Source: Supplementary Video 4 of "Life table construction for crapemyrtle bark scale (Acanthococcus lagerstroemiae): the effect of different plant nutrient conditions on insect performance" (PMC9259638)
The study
The authors rear individual crapemyrtle bark scale insects on rooted Lagerstroemia cuttings in small petri-dish chambers (25 °C, 12:12 light:dark, three plant nutrient levels). They check them daily under a stereomicroscope and record developmental stages, survival, mating and egg laying.

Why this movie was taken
It is part of the basic description of male development. It shows one white, elongated male sac, a covering of wax excreted by the second-instar male, with the insect inside at the stage the authors call P1 (second instar within the sac). It is a single close-up colour view with no fluorescent marker or stain; colours are natural. The authors photographed development with an Olympus SZX7 stereomicroscope and LC30 camera, but the setup for this movie is not stated separately. Nutrient treatment, the surface under the sac, frame interval, total duration and scale are not given; no clock or scale bar is visible in the two frames seen. Many frames are repeats (about 454 distinct of 1815).

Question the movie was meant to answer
What, if anything, changes at the male sac and around its ends during the filmed period, and how does it proceed?

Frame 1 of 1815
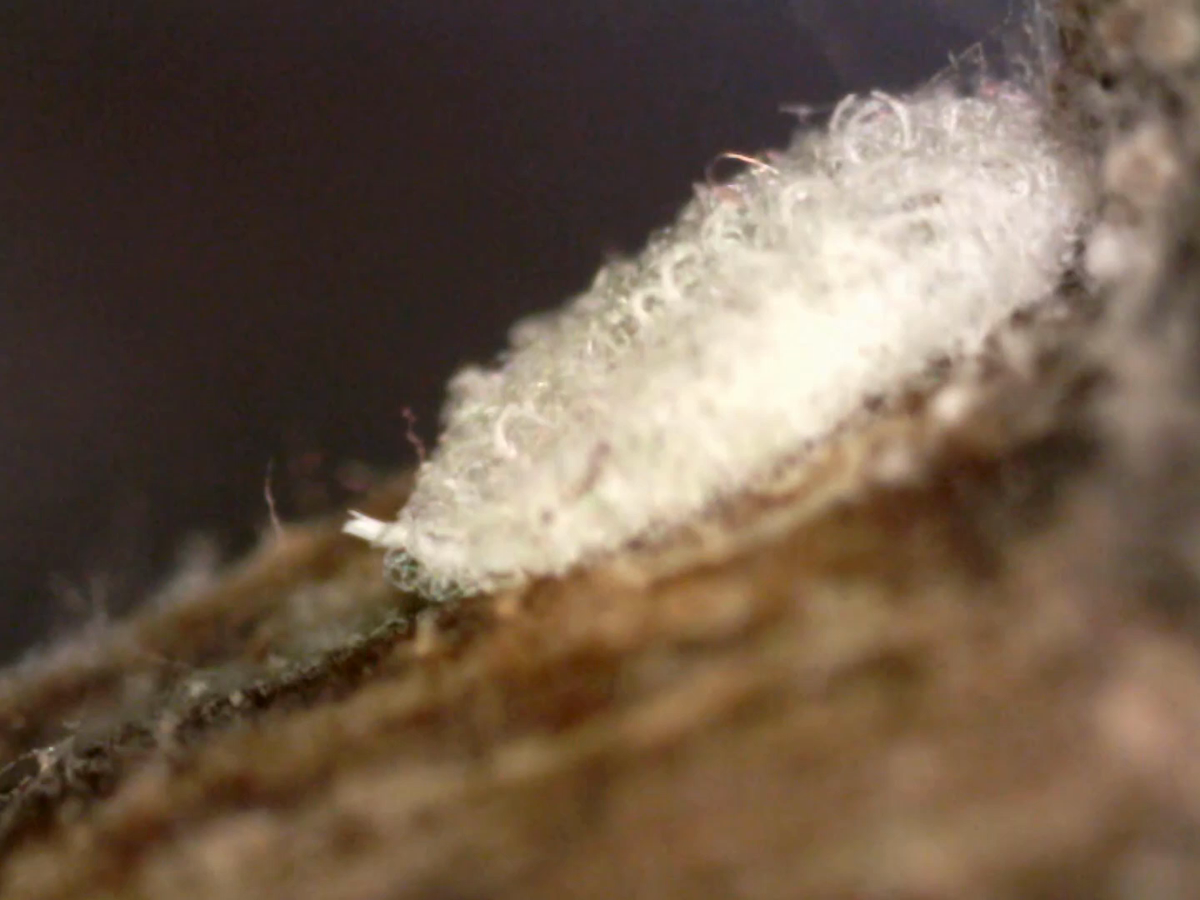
A second-instar male crapemyrtle bark scale lies hidden inside a felted wax sac that it has secreted itself. In felt scales, tubular ducts in the cuticle, fed by epidermal gland cells, extrude wax as fine filaments that curl and mat together. The curled loops over this sac's surface fit that origin. By this stage the male has generally stopped feeding or soon will. The sac shelters him from drying and attack while he passes through prepupa and pupa to a winged adult, a route females do not take. In related scales the sac keeps a slit at the posterior end, through which shed skins are pushed out and the adult later backs out.

The movie tests whether the hidden insect does anything detectable at the sac or its ends. Now the sac looks complete and intact on a bark-like surface, its wall too opaque to show the insect. At the narrower, free end, a short, forked white projection protrudes above a cluster of clear, looped filaments. This is probably the posterior opening, and the projection could be wax or the first part of a shed skin; one frame cannot decide which, nor show whether the insect is moving.

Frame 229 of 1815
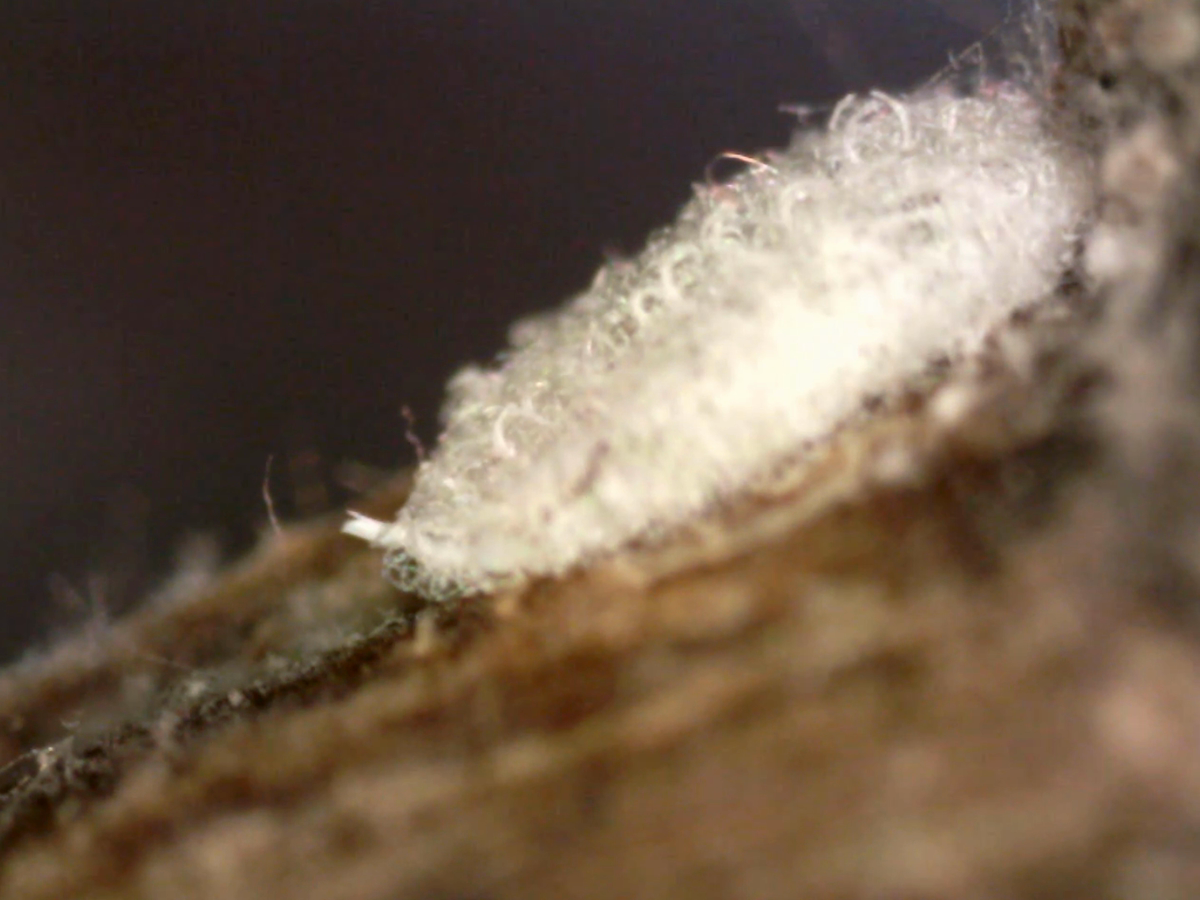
The male stays hidden and has produced no detectable change at either end of his sac so far. The forked white projection keeps about the same length and angle at the narrow end, and the clear filament loops beneath it hold their arrangement, so nothing measurable has been pushed out or drawn in. The sac's outline and surface curls also persist, which gives no sign of fresh wax being laid on the outside or of the wall being stretched from within. A small dark fleck on the wall near the narrow end becomes fainter, but a slight focus change could account for that.

This does not mean the insect is inactive: small body movements or wax secretion against the inner wall would be concealed by the felt. With the frame interval unknown, the stillness could reflect a short wait or a long resting phase. Whether the projection is wax or shed skin remains unresolved.

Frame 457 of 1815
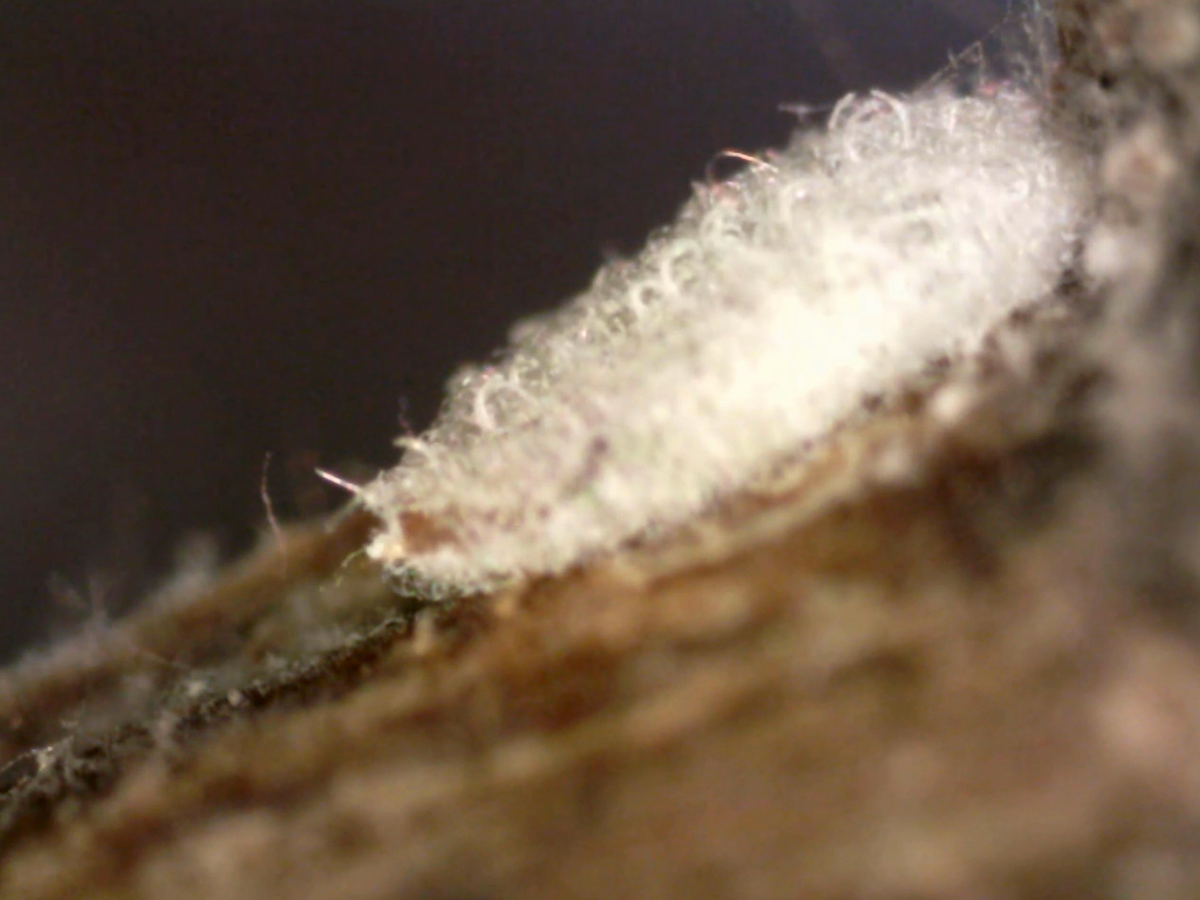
The hidden male becomes active and works his rear against the opening at the free end of his sac. From about frame 257 the felt over the free end darkens for nearly half the sac's length, while the felt at the attached end brightens slightly and the bark keeps its brightness. A dark body sliding toward the opening behind translucent felt would do this. The rim then parts and shifts outward, exposing a brown patch that is probably his body. A blunt white tip emerges, continuous with the brown surface and trailing a fine, swinging filament. It reaches furthest near frame 365 and partly withdraws by about 437, while the patch stays exposed. Abdominal muscles explain this out-and-back movement better than slow wax growth or drying.

The forked projection has come apart: a slender spike rides on the upper rim, while the broad white prong has been pushed aside or has merged with the emerging tip. The tip is probably his wax-tufted rear, and the filament a seta or wax thread. Pushing could serve excretion, moulting or widening the exit, but no droplet or free shed skin is visible.

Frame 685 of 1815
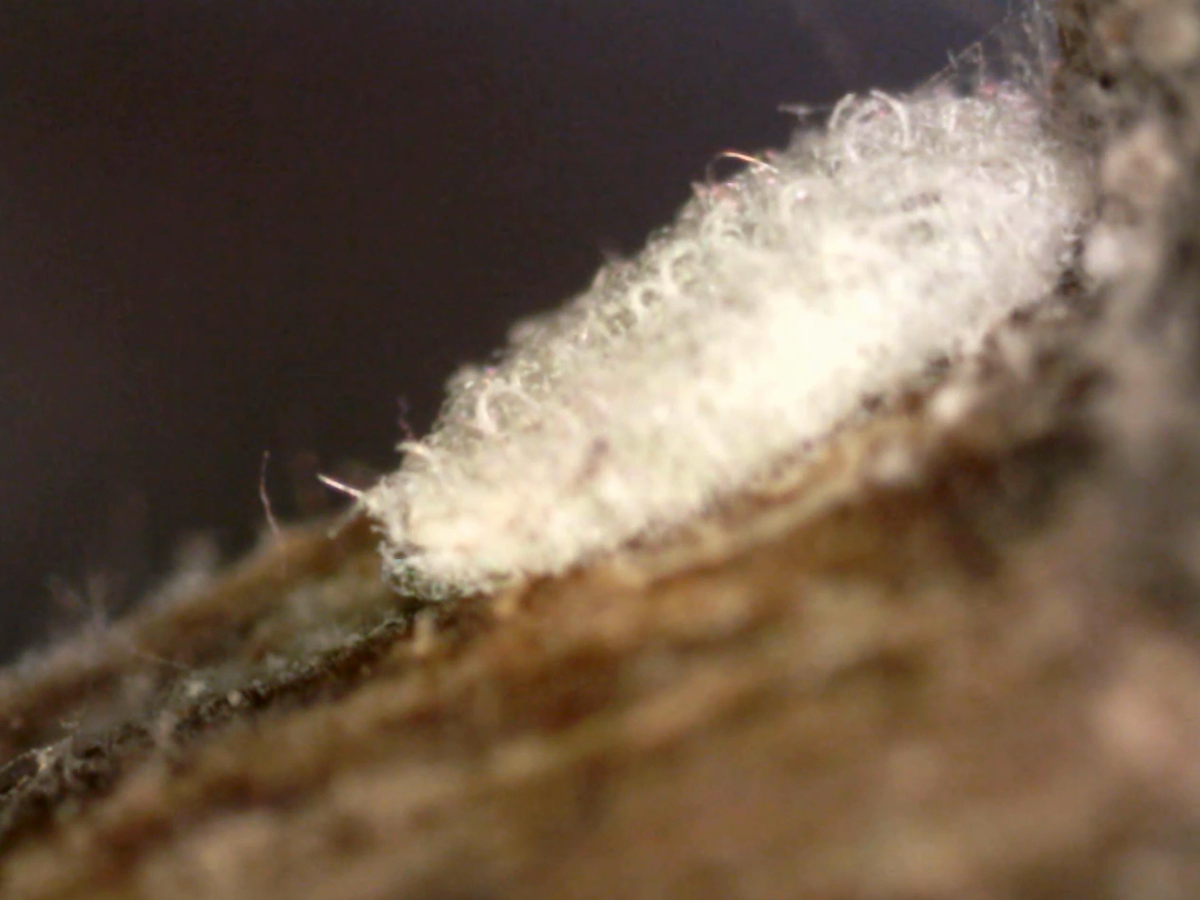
The male pulls his rear deep into the sac, and pale material later advances to the opening in his place. He first holds the brown patch at the gap with the white tip protruding. Between about frames 577 and 613 tip and patch disappear inward together, leaving a grey hollow behind the rim for some 60 frames. Their joint withdrawal strengthens the reading that both belong to his body. The brown flecks along the lower wall fade too, and the felt over the free end brightens past its starting level, while the attached end dims again. The felt therefore transmits enough to report him, and his dark body has probably moved toward the attached end.

The slender spike stays on the rim throughout, so it is anchored to the sac. A cream mass then slides forward behind the felt and closes the gap within a few frames, too fast for wax growth. Because it is pale where his body was brown, it is probably loosened old skin or displaced inner felt rather than the same rear returning. Nothing has come free.

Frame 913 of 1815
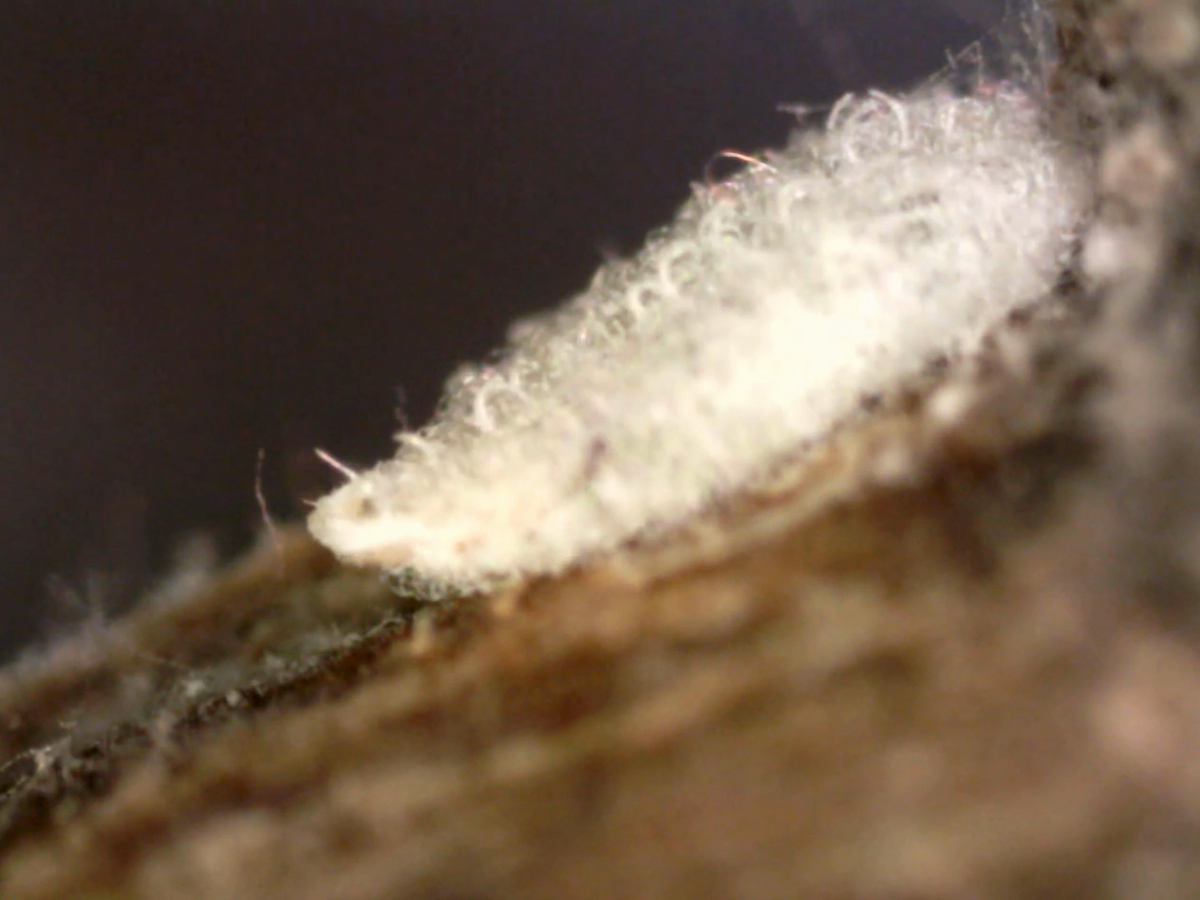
A blunt cream wedge slides out through the opening, a little further than the white tip reached before, and this time it stays. It emerges quickly between about frames 693 and 741, then only creeps outward. The burst must be driven by the male pushing from inside, since wax growth would be slow and even. The felt just inside the opening now looks brighter than at the start, with no brown patch or strong flecks until the last few frames, so his dark body is not pressed close behind the wedge for most of this time.

A pale object with no dark body filling it fits the rear of an emptied old skin, and the authors describe this movie as a second instar moulting and pushing its exuviae out of the sac. The brownish strip on its underside may be thin, folded cuticle. The spike tilts upward as the wedge passes beneath it, so the upper rim flexes, while the clear loops below stay put. A fine bristle at the tip late on is probably a seta on the skin; the dark spot near the tip could be a fold or hollow. The wedge is still attached or held.

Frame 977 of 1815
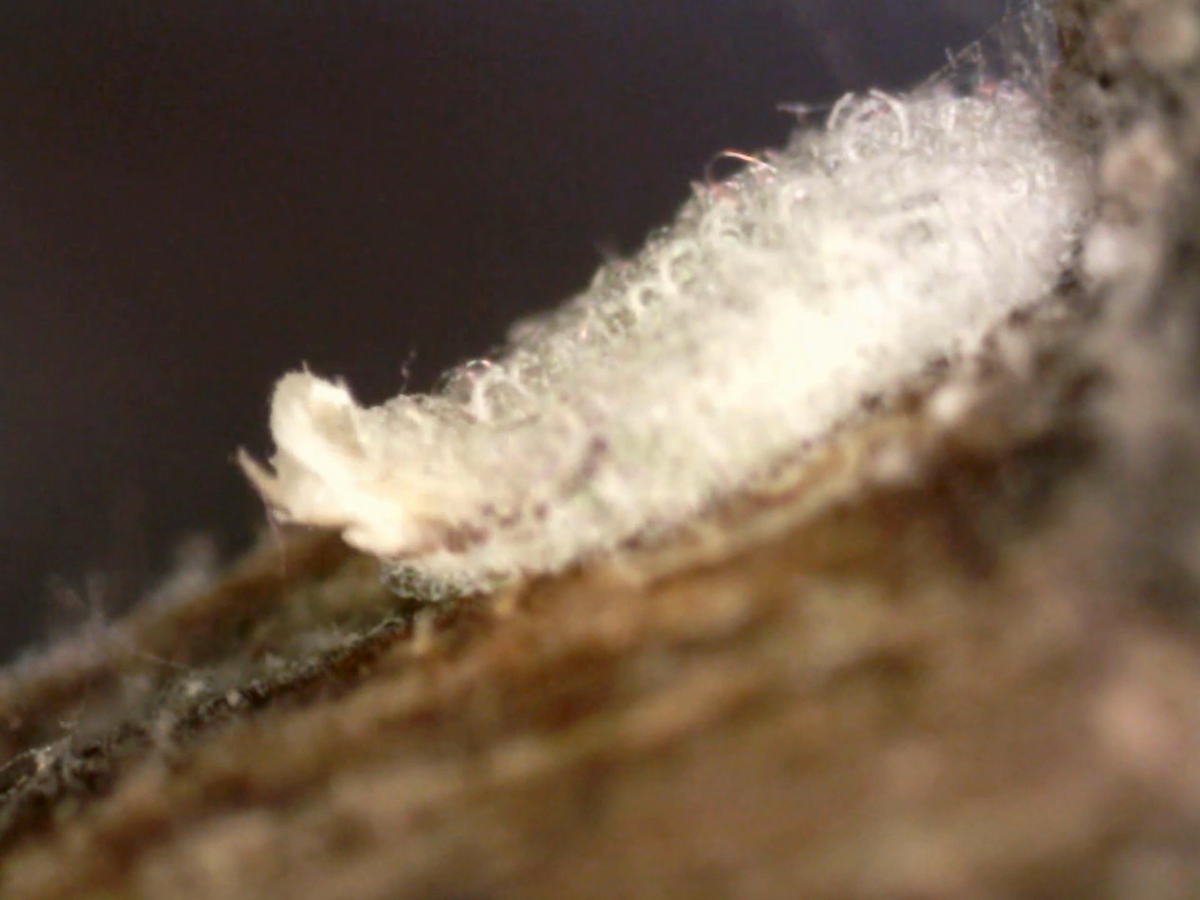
The male drives the pale wedge upward in two strong thrusts, with a hold between them. The first lifts it and splits a slender brownish prong from its underside. The wedge settles back slightly and stays nearly still until the second thrust throws it steeply upward as a blunt flap, carrying the prong up and outward. A row of brown flecks along the lower wall shows faintly with the first thrust and strongly with the second. The felt over the free end darkens again as the felt at the attached end brightens, so his whole body has probably shifted back toward the opening and is now pressing on the wedge from behind.

The tip bristle and dark spot ride on the wedge, so they belong to it; the spike on the sac rim is only pushed steeply upward and then hidden behind it. This fits a rigid push against the base of a cast skin that tilts about the opening. The prong is probably a loose strip or appendage of the old skin's underside, though its identity is not clear. Nothing has come free.

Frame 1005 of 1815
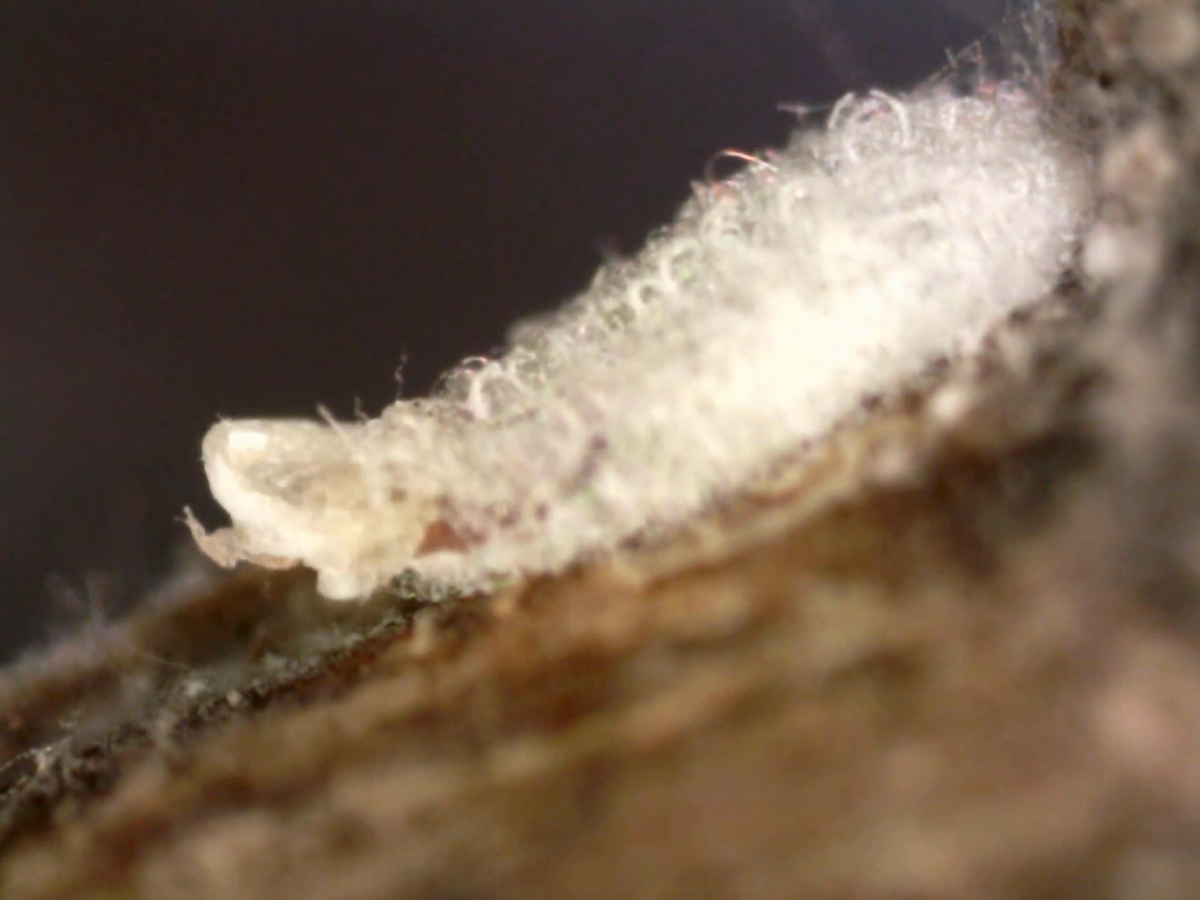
The male pushes the old skin further out of his sac in one slow push followed by a quick swing. After a brief hold, his brown body slides into view along the underside of the pale wedge, broad and crossed by lines that may be segment folds, with the first pale dots on its surface. The wedge then drops from steep to nearly level and reaches well past the rim, while the brown area shrinks to a small patch. This sequence fits abdominal muscles thrusting the body rearward, then relaxing or drawing it back.

The spike stands at the wedge's base, on the sac rim, so the wedge has slid out past it. The wedge stays out as the brown body retreats, so it is no longer filled by him. Its translucent hollow and the thin, crumpled tan strip below, formerly the "prong", look like empty, folded cuticle, as expected of the exuviae the authors describe. The skin is still held at the opening, and its splitting was hidden inside the sac.

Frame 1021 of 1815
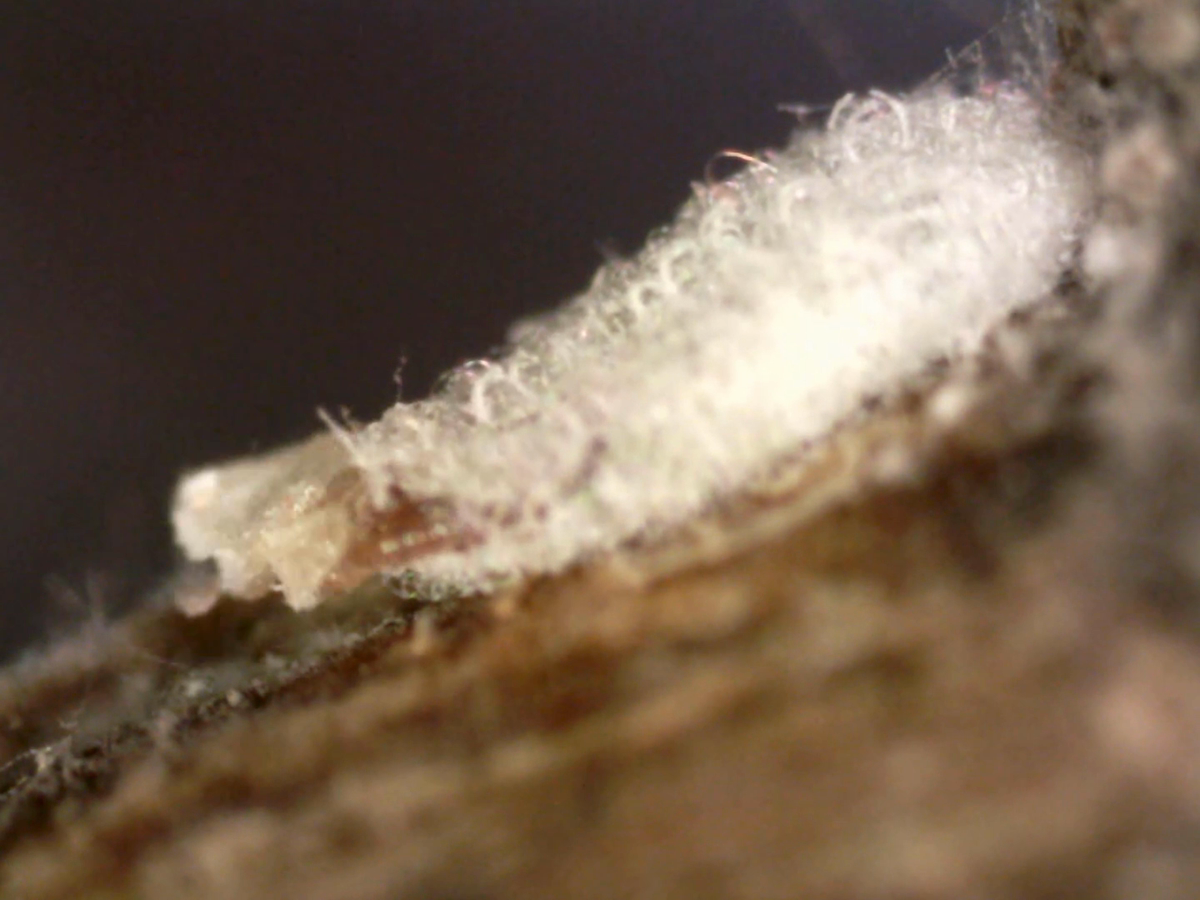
The male pushes his body back into the gap and twists and levers the old skin ahead of it. His brown surface first widens from a small patch to a triangle. It then slides outward beneath the skin as a long strip, and finally rises toward the spike as the skin swings down toward the bark. Rows of pale dots cross the brown surface. The authors' first movie shows similar segmental rows on a freshly moulted second instar, so these are probably wax pores, setal bases or raised points on newly exposed cuticle, and the surface is probably his abdomen.

As he pushes, the skin turns its hollow face out of view, narrows, and shows a rough, crumpled cream part lying against his body. The thin tan strip swings with it and ends up tucked below. Rolling and bending of the abdomen would explain this better than steady extrusion. Because the skin follows his movements, it is probably still caught on his rear or braced against it. It gains only a little distance and nothing comes free.

